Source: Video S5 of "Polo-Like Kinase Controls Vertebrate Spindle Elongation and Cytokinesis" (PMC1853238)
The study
The authors use fast-acting small-molecule inhibitors of Plk1, a mitotic kinase, on cultured cells. Removing Plk1 by siRNA disturbs early mitosis, so they add inhibitor around anaphase onset to study its later roles, following dividing cells by timelapse microscopy.

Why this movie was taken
It is the drug-treated counterpart of Video S4 (untreated PtK2 cell) and tests a second cell type besides HeLa. It shows a PtK2 cell (kangaroo rat line, more adherent than HeLa) treated with the Plk1 inhibitor BTO-1 (used at 20 µM in the study). Single panel, differential interference contrast (DIC), 100x objective, 37°C; grey levels show optical relief, with no fluorescent marker displayed. The file has 79 frames. No clock or scale bar is visible in the frames supplied; the frame interval and exact frame of drug addition are not stated.

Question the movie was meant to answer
How do the chromosomes and the shape of the cell change over time in a dividing PtK2 cell when Plk1 is inhibited?

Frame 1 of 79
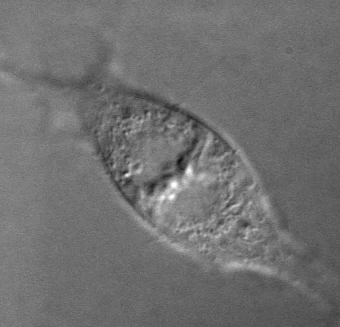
This PtK2 cell is in metaphase, or at the brink of anaphase: its few large chromosomes form a single plate across the cell's short axis, with no gap yet between sister sets and some arms trailing at the plate's edge. The smooth zones flanking the plate are the half-spindles, whose dense microtubules exclude the granular mitochondria and vesicles packed around them. The cell remains stretched and anchored by tapering processes at both ends, as expected of a line that rounds up only partly, and its sides bulge smoothly with no furrow.

Normally, once all kinetochores are attached, the APC/C triggers cohesin cleavage. Sisters then move poleward (anaphase A), the spindle elongates (anaphase B), and the midzone and astral microtubules direct Ect2 to activate RhoA at the equator, where actomyosin contracts. Plk1 acts early in spindle assembly, and in anaphase concentrates on the midzone. Adding BTO-1 around anaphase onset lets spindle assembly finish first, so the movie can ask which later steps, chromosome separation, spindle elongation or furrowing, still need the kinase. Whether the drug is already present here is not stated, but a well-aligned plate shows that bipolar spindle assembly and congression have largely succeeded.

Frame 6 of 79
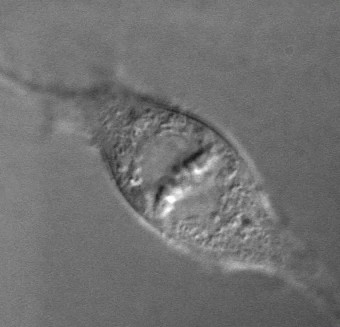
The cell is still in metaphase, and its spindle is tidying the plate rather than splitting it. Chromosome arms that had straggled toward the cortex at one edge shift and draw inward, so the plate becomes a straighter, more even bar. Its paired dark and bright edges are DIC relief on two sides of one chromosome mass, not two sister sets, and no clear gap opens between them.

Such restlessness is expected of a live metaphase spindle. In PtK cells, kinetochores oscillate as their microtubules grow and shrink, while chromokinesins and microtubule growth push on the arms; those forces probably produce the rearrangement here. The spindle zones on both sides stay clear of organelles, so bipolar structure is holding. Cohesion evidently persists too, which could mean the checkpoint is not yet satisfied or the APC/C has only just begun to act.

The cell margins remain smooth, with no equatorial ingression; without anaphase, that absence says nothing yet about Plk1's role in furrowing.

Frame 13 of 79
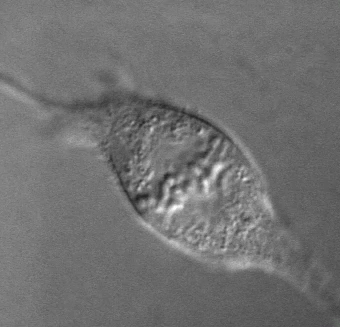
The cell appears to be entering anaphase: cohesion between sister chromatids is probably giving way, and the spindle is starting to pull the two sets apart. The chromosomes hold a compact plate through frame 11. The plate then broadens at frame 12, and by frame 13 it has loosened into separate wavy strands, many running along the spindle axis. Arms would take that orientation when kinetochores lead poleward and the arms trail behind them.

So abrupt a change along the whole plate fits separase cutting cohesin once the APC/C is active, better than the slow, local oscillations of metaphase. No clean gap separates two sets yet, however, so cohesion fatigue or plate scattering, helped by a slight focus change, remains possible; paired masses moving to opposite poles would settle it.

If this is anaphase, Plk1 inhibition, assuming the drug is acting by now, has not prevented its onset. The equatorial cortex is still smooth, but it is too early to expect a furrow.

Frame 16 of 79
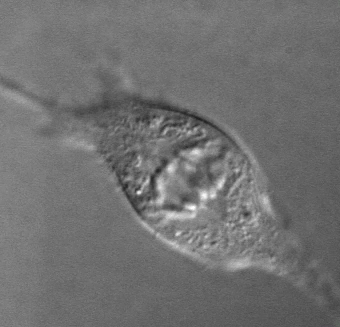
The spindle is now separating the sister chromatids, which settles the earlier doubt: this is anaphase, not a scattering plate. By frame 14 the chromosomes form two opposed bands, and by frame 16 a clear gap lies between them, each set moving toward its own pole. Such coordinated, paired movement means that cohesin has been cleaved along most chromosomes and that kinetochores are following shortening microtubules (anaphase A). The smooth half-spindle zone ahead of each set narrows, as expected if chromosomes approach the poles, though the poles themselves are not visible, so any anaphase B contribution cannot be separated out.

Long arms still trail at the edges of the two sets, partly bridging the gap. In PtK cells the largest chromosomes commonly lag this way, so this need not be a drug effect.

If BTO-1 is already acting, sister separation proceeds despite it. The opening interzone is where midzone microtubules should bundle and, normally, recruit Plk1. The equatorial cortex still bulges smoothly, but a furrow would barely be due yet.

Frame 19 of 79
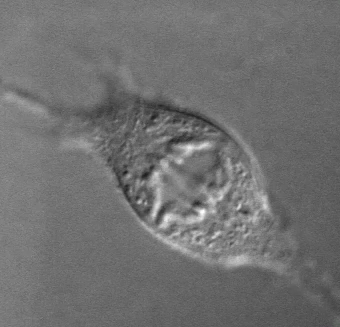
Anaphase continues, with the spindle drawing the two sister sets further apart and stretching the trailing arms out of the space between them. At the lower flank, the long arms that lay side by side across the gap at frame 16 have swung into an open V by frame 19, each leading back to its own set, and meet only near the cortex. At the opposite flank one long arm still points across the equator. Cohesion along these arms is therefore largely resolved, and their lag probably reflects length and drag rather than a failure to separate.

Granules now crowd close behind the poleward face of each set, where smooth half-spindle lay before, consistent with further kinetochore-fibre shortening. The interzone is smooth, with faint streaks along the spindle axis that may be midzone microtubule bundles, though a thin stretched arm could look similar.

The equatorial cortex remains convex. With the sets clearly apart, furrowing should soon be due, so its presence or absence will begin to be informative.

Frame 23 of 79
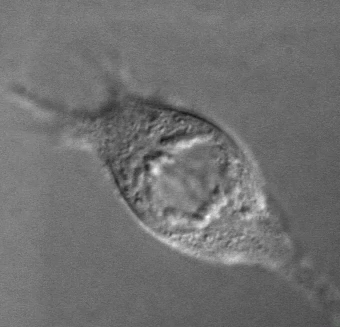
The two sister sets finish disengaging at the lower flank, completing separation of the last arms that visibly met across the equator. The V-shaped pair still touches near the cortex at frame 20; its tips come apart by frame 21, and by frame 23 the arm of one set has shortened or dropped out of focus while the other lies along its own set. This supports the earlier reading that these arms were long and lagging rather than persistently joined.

The sets move apart by about another quarter between frames 19 and 23, at a slower rate than before, and each forms a more continuous, curved band. Anaphase A is therefore still running but probably slowing. Between the sets the interzone widens and stays free of large granules, with faint axial streaks consistent with midzone microtubules, though DIC cannot show whether these are properly bundled.

The equatorial cortex remains smoothly convex on both sides, and the cell has not elongated. That is not yet informative: the untreated counterpart is also unfurrowed this many frames after its sisters part, if the two movies share a frame interval.

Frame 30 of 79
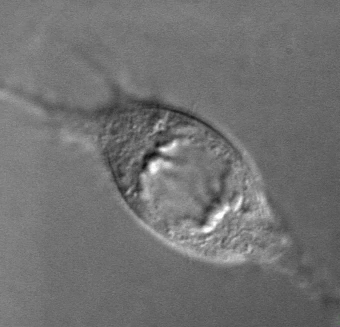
The spindle has almost finished moving the chromosomes, and the sister sets are gathering into compact late-anaphase masses. The gap between them grows by only about a tenth from frame 23 to 30, while each set contracts from a broad curved band into a shorter, thicker one. A focus change around frames 25–27 probably exaggerates this. Gathering of the kinetochores near each pole would produce it, with long arms still following: one wavy arm trails from one set toward the equator along the flank, and shorter arms reach inward from the other.

The cell body shortens slightly and becomes more oval as its ends draw in. A tubulin recording of this same cell shows the poles holding a nearly constant distance over these frames, so anaphase B has stalled; in the untreated counterpart the sets are about twice as far apart after a similar number of frames, if the intervals match. The equatorial cortex also stays convex on both sides. The untreated cell begins a two-sided furrow at about this point, so the missing furrow now counts more against simple lateness. In human cells, Plk1 phosphorylates the centralspindlin subunit Cyk-4 so that it can bind Ect2 and activate RhoA [PMC2680334]; loss of that step probably explains the smooth equator, though DIC cannot show it.

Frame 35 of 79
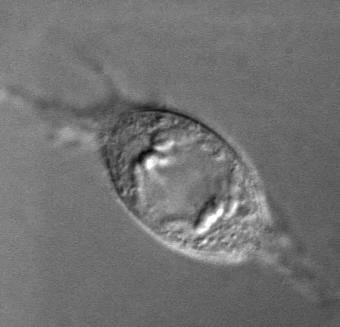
Chromosome movement has stalled, and the sister sets are now mainly consolidating. The distance between them barely changes from frame 30 to 35, so anaphase A appears essentially complete, with no sign of later spindle elongation. The set nearer the thinner tail process merges from a knobbly row of arms into a smoother, thicker bar, and the arms that reached inward from it become harder to see. Such clustering is expected as late-anaphase chromatids pack together before nuclear envelopes reform, though no envelope is visible. A long arm still extends from this set along the lower flank, and short prongs project inward from the other.

The interzone stays largely free of granules, suggesting that something, probably remaining microtubules, still excludes them. Yet the equatorial cortex keeps its convex curve on both sides, without even a shallow indentation. Chromosome progress is therefore increasingly uncoupled from furrowing, consistent with failed Ect2–RhoA activation at the equator, although RhoA itself is not seen and later frames must exclude a delayed furrow.

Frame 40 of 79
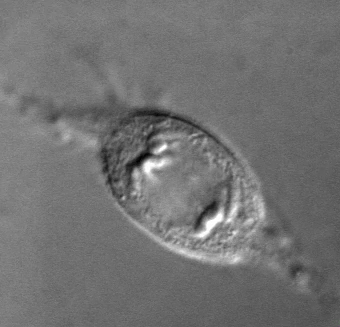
The cell is holding in late anaphase: its spindle has stopped pulling the chromosomes noticeably further apart, and its cortex has not begun to furrow. The sister sets stay almost the same distance apart. The set nearer the thinner tail process remains a compact bar, while the other keeps its short arms pointing inward, so its chromatids are not yet fully packed. The feature along the lower flank that I read as a long trailing arm fades among granules by frame 40. It may have shortened or left focus, or it may have been partly an organelle boundary.

Granules begin to edge into the interzone along that flank, but its centre stays clear. Loss of microtubules there is not the reason: a tubulin recording of this same cell shows fibres still running along that flank and the central interzone filling with bundles. The granules probably move among looser peripheral fibres while the dense central bundles keep them out.

The equatorial cortex still curves outward on both sides. With the chromosomes parked this long, a merely slow furrow becomes less likely, and failure of equatorial RhoA–actomyosin activation under BTO-1 more so.

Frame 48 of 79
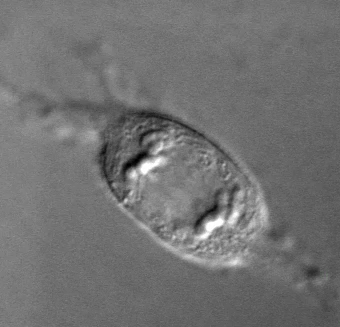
The cell is moving on toward mitotic exit without starting to divide: its chromatids keep packing together while the spindle adds almost no separation. In the set nearer the broader process, the inward-pointing arms shorten progressively from frame 41, leaving a smoother bar by frame 48. The opposite set stays compact but becomes more knobbly along its upper part, so packing is uneven; no nuclear envelope is visible.

The cortex now changes slightly. Both equatorial flanks flatten, making the cell a little slimmer, but neither forms an indentation. Because the flattening spans the whole flank, it probably reflects general cortical tension or early respreading rather than a focused actomyosin ring, though very weak equatorial contraction cannot be excluded.

Granules and fine streaks running parallel to the cortex become clearer along the upper flank, while the central interzone stays clear. The streaks could be elongated mitochondria or microtubule bundles. Persistent central exclusion suggests that some midzone microtubules remain, yet no local furrow follows.

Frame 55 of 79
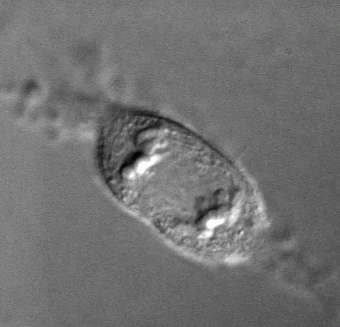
The cortex now begins to bend inward at the equator, but only on one side and only slightly. The lower flank, nearly straight at frame 48, becomes gently concave by about frame 51 and deepens slowly to frame 55, roughly midway between the sister sets. The opposite flank stays convex. The position and steady progress suggest weak equatorial contraction, so some RhoA–actomyosin activity may remain or be arriving late, and my earlier reading of complete furrow failure needs softening. The ends respreading around a slack middle could make a similar dent; continued ingression would favour contraction.

Chromosome separation stays stalled. The set nearer the thinner tail shows more distinct blunt projections toward the interzone, so its arms are still not fully packed, though focus may exaggerate this. No nuclear envelope is visible. Granules thicken beneath the dent while the central interzone remains largely clear. A tubulin recording of this same cell shows a broad array of bundles across the interzone, with fibres still present beneath the dent, so the cell keeps a midzone yet gets only this feeble cortical response.

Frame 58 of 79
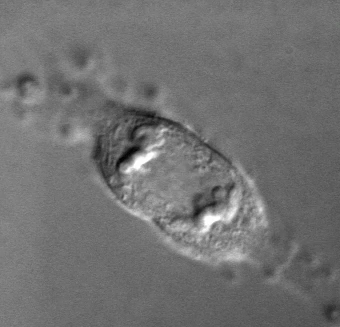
The cortex keeps its weak one-sided ingression without turning it into a furrow that cuts into the cell. The lower-flank dent hardly deepens from frame 55 to 58 but looks more like a local kink. The opposite flank straightens near the equator without bending inward. A localised kink slightly favours weak equatorial contraction over a slack middle, probably from residual or late RhoA activity; its slow progress fits impaired Ect2 recruitment under BTO-1.

The cortex is livelier at the cell's ends, where rounded, out-of-focus protrusions change from frame to frame around both processes. These are probably blebs or ruffles, so the cell surface remains active even though ingression is feeble; they could also reflect early respreading.

The sister sets stay parked. In the set nearer the thinner tail, two previously distinct segments look more continuous by frame 58, consistent with further packing, while a looped arm still projects into the interzone. The central interzone remains largely clear.

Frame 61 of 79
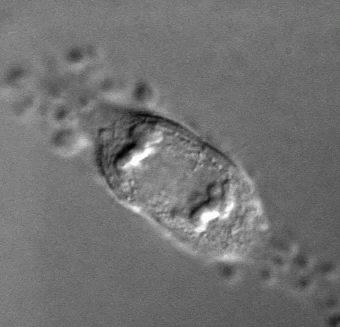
The cell's weak equatorial ingression is slackening, while its cortex keeps blebbing at both ends. The kink in the lower flank at frame 58 smooths out from frame 59, leaving that side nearly straight by frame 61, and the opposite flank remains gently convex. This weakens my reading of the dent as an early furrow: any contraction there was not sustained, and passive bending of the margin is again plausible.

Rounded protrusions around both processes differ in every frame. One swells at the corner of the broader end at frame 60 and is reduced to a small angular corner by frame 61. In other cells, such blebs form where actomyosin-driven pressure pushes membrane off the cortex, then retract as actin and myosin reassemble. The cell therefore probably retains contractility but fails to focus it at the equator, as expected if BTO-1 blocks Ect2 recruitment to the midzone.

The sister sets remain parked; the looped arm near the thinner tail now looks like a narrower zigzag, from further packing or a focus shift.

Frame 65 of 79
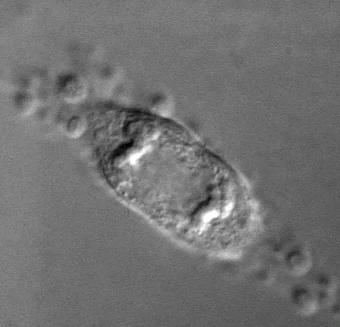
The cell stays undivided while its actomyosin cortex spends its force on blebbing rather than on a furrow. One large, round bleb at the broader end stands out at frame 62 and is no longer recognisable at frame 63; others appear by frame 65 at both ends. Such fast turnover favours pressure-driven blebs over respreading lamellae, although blebs moving through focus would add to the flicker. The upper flank gains a thin pale border beside the equator by frame 65, where its outline is straight or bends very slightly inward. This could be weak local contraction or a shallow bleb, but it is not yet a furrow. The lower flank stays smooth and nearly straight, so the earlier dent has not resumed.

The sister sets almost hold their distance, edging apart by only a few percent. Near the thinner tail, the zigzag arm shortens and merges with its set, probably further packing, though focus shifts could contribute. The central interzone still excludes large granules, and a tubulin recording of this same cell shows dense midzone bundles there. The bundles therefore persist without triggering equatorial contraction, as expected if BTO-1 blocks Ect2–RhoA signalling.

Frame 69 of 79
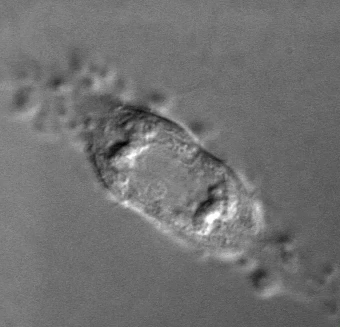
The cell begins to move its sister sets apart again while it still spends its contractility on blebbing rather than division. The distance between the sets, almost flat for many frames, grows by roughly 5% from frame 65 to 69. A tubulin recording of this same cell shows the poles moving outward with them and losing contact with the ends of the midzone bundle. Pull from the cell ends, through asters or the spreading cortex, is a more likely cause than midzone sliding.

One bleb at the corner of the broader end can be followed: round and close to the cell body at frame 66, smaller and wrinkled through frames 67–68, and gone by frame 69, leaving a smooth edge. That sequence is what retraction looks like when actin and myosin rebuild under a detached membrane. The end toward the thinner tail gains a smooth, granule-poor margin, either a broader bleb or early respreading.

The upper flank bends slightly inward near the equator by frame 69, without a clear matching indentation opposite. This is too slight to call a furrow. The hooked arm of the set at the broader end becomes harder to see, and the other set looks thicker and rounder, probably from packing, though focus changes too. A small granule cluster appears inside the interzone at frame 69, although the midzone bundle is still dense.

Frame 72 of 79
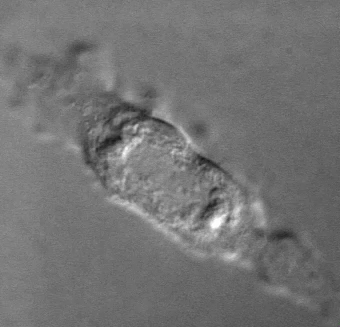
The cell is switching from blebbing to respreading, a sign that it is leaving mitosis without having divided, and its sister sets are carried apart as the ends spread. The cluster of rounded blebs at both ends thins through frames 70–71, and by frame 72 broader, smoother, granule-poor margins take their place. In exiting cells, falling Cdk1 activity lets adhesions and actin-driven lamellae rebuild, which probably underlies this change, although some blebs may simply have left focus.

The sister sets separate by more than a tenth between frames 69 and 72, the fastest movement since early anaphase. A tubulin recording of this same cell shows the poles moving out together with them while the midzone bundle between them does not lengthen, so outward pull from the ends fits better than sliding in the midzone.

The flank opposite the earlier dent bends inward steadily near the equator, turning the slight bend at frame 69 into a clear shallow concavity. The other flank stays nearly straight. Weak residual RhoA-driven contraction could do this, but so could the ends spreading and drawing out the middle.

Granules increasingly texture the interzone, especially toward the straight flank, but the midzone bundle remains dense, so this is not evidence that it is dissolving. The sets lose contrast and crisp edges, perhaps from early decondensation, with focus drift as an alternative.

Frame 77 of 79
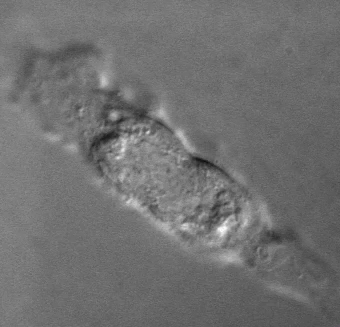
The cell is leaving mitosis with a weak, lopsided contraction at its equator but no division. The shallow concavity on the upper flank sharpens gradually into a notch by frame 77, between the two sister sets, while the opposite flank shows at most a faint inward kink around frames 75–76. So local a bend is harder to explain by spreading ends alone, so I now lean toward late, residual RhoA–actomyosin activity. With so little ingression opposite, the equator stays broad. Partial Plk1 inhibition, or astral signals that bypass the midzone, could produce this; DIC cannot distinguish them.

A fine streak runs inward from the notch at frames 73–74 and is fainter later, perhaps a microtubule bundle or elongated mitochondrion.

Respreading continues: the broader end gains a well-defined margin, and organelles become visible inside both end processes. The sister sets keep moving outward, by close to a tenth between frames 72 and 77. Fine granules texture much of the interzone, yet a tubulin recording of this same cell still shows a dense midzone bundle there, no longer than before, with the poles well beyond its ends. The half-spindles have come apart from the midzone, rather than the whole spindle disassembling. The sets keep fading, especially at the broader end, which fits decondensation, though focus drift contributes and no nuclear envelope is visible.

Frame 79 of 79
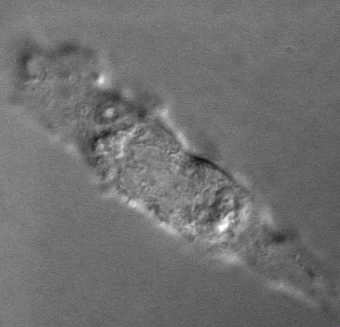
The cell ends the movie undivided: its chromosomes have separated, but its equatorial cortex has made only a shallow, lopsided notch. That notch persists through frame 79 without clearly deepening. The flank on its broader-end side flattens, while the opposite flank bends inward faintly at most. Stable position between the sister sets supports weak local contraction, but this is not a closing ring.

Respreading continues at the broader end, where the rounded cell body blends into the process and its outline becomes less distinct. Small granules gather beneath the notch, and elongated streaks, possibly mitochondria, appear beside the broader-end set, though a focus shift probably contributes. The sister sets have now almost stopped moving apart and are poorly defined, with no convincing nuclear envelope.

Overall, anaphase A succeeded, while spindle elongation during anaphase was slight and cytokinesis was not completed. The later separation of the sets came with respreading of the ends and without lengthening of the midzone bundle seen in a tubulin recording of this same cell, so it is not a normal anaphase B. This fits Plk1 requirements in spindle elongation and in activating equatorial Ect2–RhoA, but the cause rests on comparison with the untreated cell and on molecular evidence outside this movie.

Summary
A dividing cell must separate its sister chromatids, elongate its spindle, then contract actomyosin between the two sets. No clock is visible, so times are frame numbers. This PtK2 cell holds a tidy metaphase plate until frame 11. Cohesion then releases, and two opposed sister sets form by frame 14 with a clear gap by frame 16. Kinetochore fibres probably pull them poleward, and the last long arms disengage by frames 21–23. Rapid separation ends near frame 30. The distance between the sets then rises by only about a tenth until frame 62. From about frames 63 to 77 the sets move apart again, by roughly a third, as the cell ends respread.

The cell body shortens by about an eighth up to frame 40. The equatorial cortex stays convex until then, flattens by frame 48, dents on one flank at frames 51–58, then relaxes by frame 61. Blebs become conspicuous at both ends around frames 57–70. The opposite flank starts to bend inward between frames 64 and 69 and forms a shallow notch from frame 72, while the ends respread. By frame 79 the equator is about a third narrower than in anaphase but undivided, and the chromosomes are poorly defined.

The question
In this BTO-1-treated cell, sister chromatids separate (frames 13–30) and become compact (frames 30–48), but the spindle elongates little and no two-sided furrow cuts in. The cell bulges smoothly, slims, blebs and respreads, with a transient dent (frames 51–58) and then a shallow notch on the other flank. Tubulin recorded in the same cell (Video S7) shows the poles only about 13% further apart at frame 61 than at anaphase onset. In the untreated cell (Videos S4 and S6) the poles separate by about 60%, and a furrow appears on both flanks about 19 frames after onset, then closes to a thin bridge.

The descriptive question is answered clearly for this cell. The causal one is only partly answered: these are single cells, and the timing of drug addition and the frame intervals are unstated. Failed Ect2–RhoA activation is an inference from human cells, where Plk1 phosphorylation of Cyk-4 recruits Ect2 [PMC2680334]. The same-cell recording runs to frame 112: the shallow constriction reaches both flanks around frames 84–90, then relaxes without cleavage.

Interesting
1. Weak ingression appears on one flank, relaxes, then returns mainly on the other (frames 51–61 and 64–79). Residual Plk1 activity or astral signals might activate RhoA locally without sustaining a ring. Confidence is moderate to high for the shape changes, low for the cause. Image a RhoA biosensor and myosin II across inhibitor doses.

2. The equator slims and blebs cluster at the ends although no ring closes. Human cells lacking the centralspindlin subunit RACGAP1 also elongate moderately, flatten at the midzone and lose polar actin without a ring [PMC8490981], so polar softening could explain much of this. Confidence is high for blebbing and slimming, low for a drug effect. Count blebs in treated and control cells, and test myosin or ROCK inhibition.

3. The sets and poles move apart late (frames 63–77), yet the midzone bundle stays dense and does not lengthen; the poles pull away beyond its ends. Spreading ends or cortical pulling on asters probably carry the chromosomes, rather than midzone sliding. Invading granules therefore do not mean the midzone has dissolved. Confidence is high for the late separation and the persistent bundle, moderate for the mechanism. Cut the bundle or the asters with a laser, or block respreading, and measure pole-to-pole distance.

